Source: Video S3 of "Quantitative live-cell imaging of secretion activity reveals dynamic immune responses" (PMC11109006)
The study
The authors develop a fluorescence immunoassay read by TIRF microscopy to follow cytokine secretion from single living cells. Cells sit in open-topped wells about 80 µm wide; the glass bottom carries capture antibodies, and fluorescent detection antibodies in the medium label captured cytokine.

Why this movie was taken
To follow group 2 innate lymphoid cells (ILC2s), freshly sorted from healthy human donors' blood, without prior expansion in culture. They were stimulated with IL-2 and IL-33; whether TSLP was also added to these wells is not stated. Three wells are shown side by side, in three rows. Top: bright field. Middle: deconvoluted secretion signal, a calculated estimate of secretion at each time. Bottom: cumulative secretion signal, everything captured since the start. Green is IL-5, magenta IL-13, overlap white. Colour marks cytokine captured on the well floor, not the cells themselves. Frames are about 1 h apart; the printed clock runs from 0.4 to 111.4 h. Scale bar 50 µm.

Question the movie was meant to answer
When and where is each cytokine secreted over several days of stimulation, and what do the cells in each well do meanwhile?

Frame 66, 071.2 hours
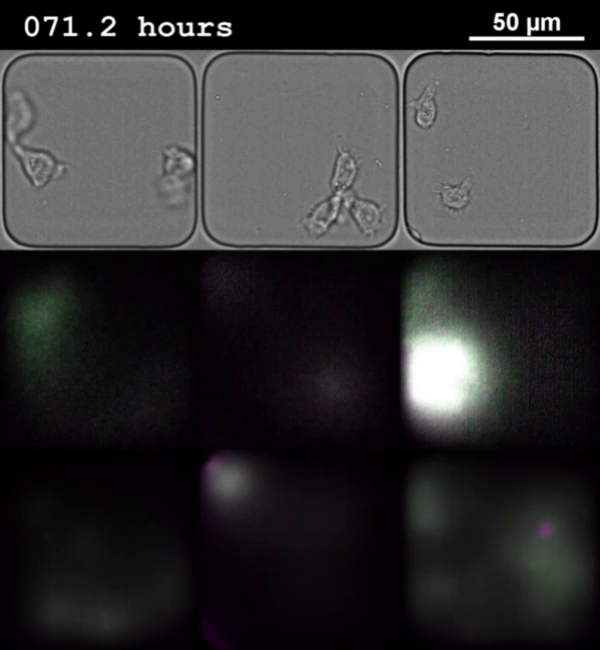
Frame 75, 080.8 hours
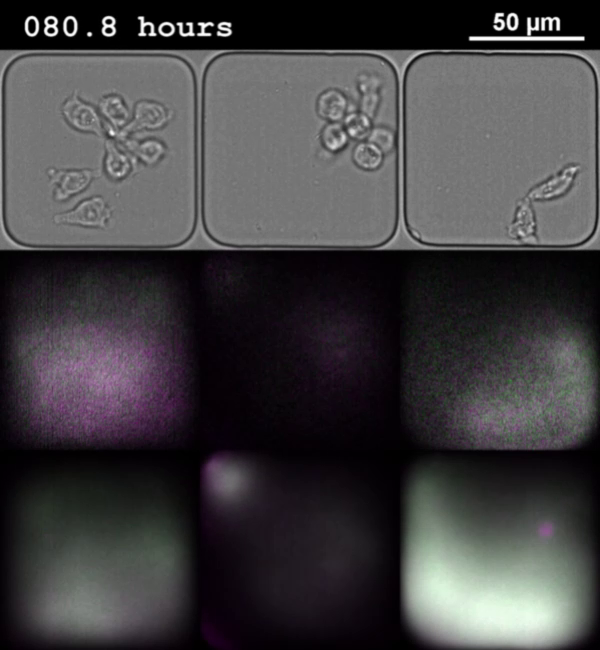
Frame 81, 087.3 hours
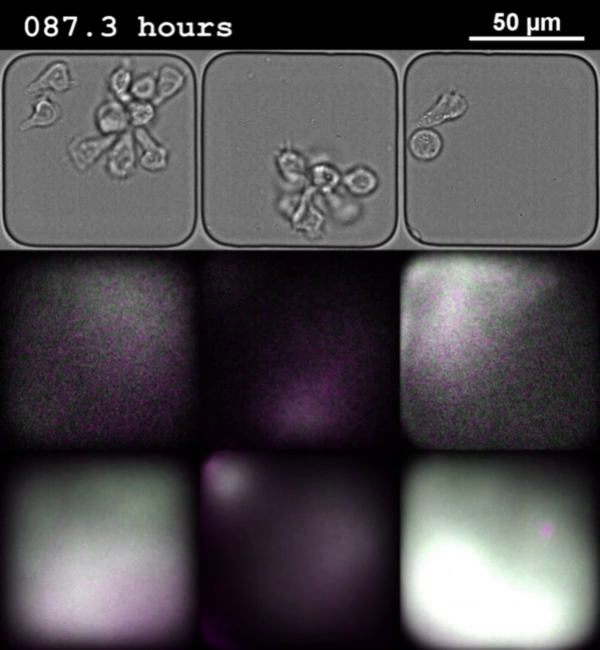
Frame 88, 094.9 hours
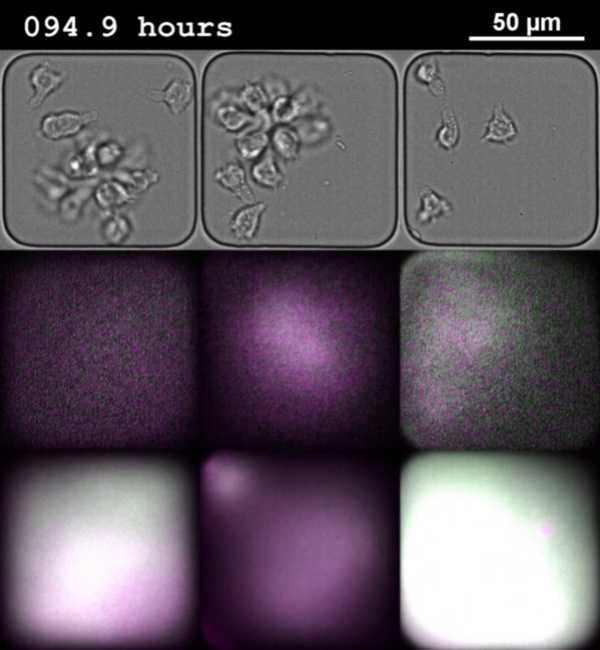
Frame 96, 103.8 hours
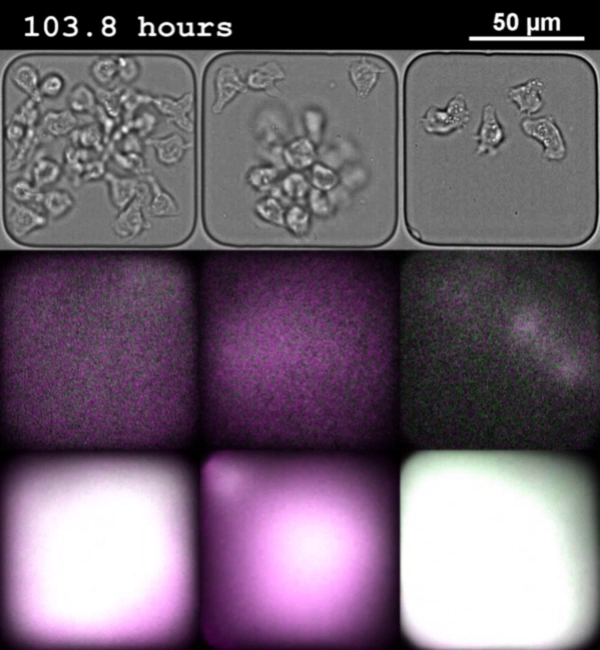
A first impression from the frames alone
Secretion becomes IL-13-leaning in the two crowded wells but stays balanced in the sparse one. Seen: the left group starts IL-5-leaning (65.9-71.2 h), turns mixed and IL-13-leaning as it multiplies, and stays so. The middle founder co-secreted both near 36-46 h, but its crowded descendants are IL-13-dominant. The right group, with few cells, keeps an almost balanced rate even at 111.4 h. Selective saturation of IL-5 capture or depletion of IL-5 detection antibody is a serious alternative, yet the right floor has captured heavily and should shift first if that were the cause. Inference: density, contact, division number or falling stimulus per cell may favour IL13 over IL5. Three wells allow only a correlation.

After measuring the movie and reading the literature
IL-13 lean grows late; crowding not shown
In three wells of multiplying human ILC2s the secretion signal drifted from IL-5 towards IL-13, strongly over the whole of the two crowded wells and weakly in the sparse one, but the data cannot show that crowding, or even a change inside the cells, is the cause.

The tests that would separate biology from assay (seeded numbers, fresh capture floor, transcripts per cell) cannot be done here, and there are only three wells. A density effect is therefore unproven.

What is seen: the two crowded wells turn IL-13-leaning as wholes, the sparse one hardly does. From about 60 to 111 h the displayed IL-13/IL-5 ratio goes from 0.74 to 1.73 (left), 1.13 to 1.78 (middle) and 0.89 to 1.10 (right). Cumulative-signal slopes agree without deconvolution, though late usable pixels are at well edges and the early middle ratio is noisy. Absolute dominance cannot be read, because the paper's own rendering of the middle well is green at 72-84 h.

The sparse well was not simply balanced. Its cell-associated signal rises from 0.90 to 1.28, with pink patches beside cells. The same measure ends higher than it began in 3 of 3 wells, but not along one course: left is near flat until the last bin, middle peaks at 1.52 and falls. Part of the sparse well's level grey field may be a phantom. One floor spot abandoned by the middle founder kept an apparent secretion of about 15% of its stored signal for some 24 frames. It could not be followed later, and scaling it to the clipped right floor is inference.

Evidence is mixed on cause. Against crowding as sole driver: at eight cells the wells differ (1.13, 1.5-1.9, 1.08). For it: the whole-well contrast outlasts my phantom subtraction, and the paper's Fig 6A shows one crowded clone pink-white and two sparse ones green, although the crowded clone's transcripts show no raised IL13. Against simple IL-5 saturation: the middle well leaned to IL-13 on a nearly unused floor while the right took up IL-5 on a fuller one. For some saturation: IL-5 plateaus as cells multiply, and the right well's drift is greatest where its floor is most loaded. Cross-staining leaves a small residue but predicts the wrong well. An IL-13-rich wide component in the aggregated wells could be wider spread of IL-13 or under-read IL-5; neither was tested.

The paper plots the middle well, warns of capture limits after day 4 and limits its analysis to 72 h. It does not discuss the ratio and crowding, and nine searches found no such report. A relative drift is seen; whether cells change their output, and why, remains open.

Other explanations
1. Density or contact favours IL-13 (first reader), about 0.2. For: the whole-well contrast, 2 crowded against 1 sparse, which survives phantom subtraction; Fig 6A, 1 crowded clone (H3) pink-white and 2 sparse clones green. Against: at 8 cells the wells differ (1.13, 1.5-1.9, 1.08); similar cell-associated ratios in the last bin; Fig 6C shows no more IL13 mRNA in H3 than in H1/H2, with IL13/IL5 within their range by colour reading.

2. Clone differences, about 0.2, can coexist. For: equal-count comparison; per-cell right output 4 to 14 times the others at frames 67-72 (27-37 against 2.5-6.5, IL-13); wide spread between mouse wells. Against: the ratio changes within wells. The left well's clonal origin is not established.

3. IL-5 capture saturation or antibody depletion, about 0.1 as main cause. Against: the middle leans to IL-13 (1.87) at mean IL-5 CSS 34, while the right still gains IL-5 (96) at CSS 209; medium is shared. For: IL-5 plateaus on the left and in the middle (about 60) while cells increase; authors suspect capacity or accessibility. Likely contributor late.

4. Slow cross-staining of IL-5 complexes by the IL-13 antibody, about 0.1. For: the vacated spot's CSS ratio rises 0.90 to about 1.0 with IL-5 flat, as does the general early-IL-5, late-IL-13 order. Against: the well with most captured IL-5 leans least.

5. Display scaling: Fig 4A shows the same middle well green at 72-84 h and white-centred at 96 h, so 'IL-13-dominant' is unsupported in absolute terms; it does not explain a relative drift.

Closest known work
Nearest opened: PMC11109006 (source) plots the middle well's two traces and warns of day-4 stagnation; it does not discuss ratio or crowding. Left as new: only the three-well comparison of the ratio, cause unknown.
PMC10509846 (opened, passages): same assay on human blood ILC2s for 48 h, rates of IL-5 and IL-13 positivity; no ratio against cell number in the passages read.
PMC3882882 (opened, passages): human Th2 cells divide into IL-5- and IL-5+ subsets and IL5 can be changed without IL13; T cells, and there more differentiation means more IL-5.
PMC5716969 (opened, passages): mouse ILC2 phenotype is dynamic, IL-5 and IL-13 stay high; no density test in the passages read.
PMC7018708, PMC9998924 (search result only): density-dependent macrophage activation.
PMC7662114 (search result only): activated ILC2s express LFA-1 and ICAM-1.
Nine searches returned no report of a density-linked IL-5/IL-13 shift in ILC2s; titles and abstracts only.

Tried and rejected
Dark-offset tint: removed. Clipping: DSS at most 7% clipped, right well frames 66-68; late CSS is clipped, so unclipped pixels were used. Noise cut off at zero: negligible late, but not in the early middle well, where 33% (IL-13) and 59% (IL-5) of pixels are near zero in frames 72-75, so its early ratio is insecure. Deconvolution alone: CSS slopes agree in direction. Method control: the visible magenta spot in the right well reads 59 red to 3 green. Unresolved: right-well CSS beyond clipping, counts in aggregates, phantom at late times, independence from floor loading.

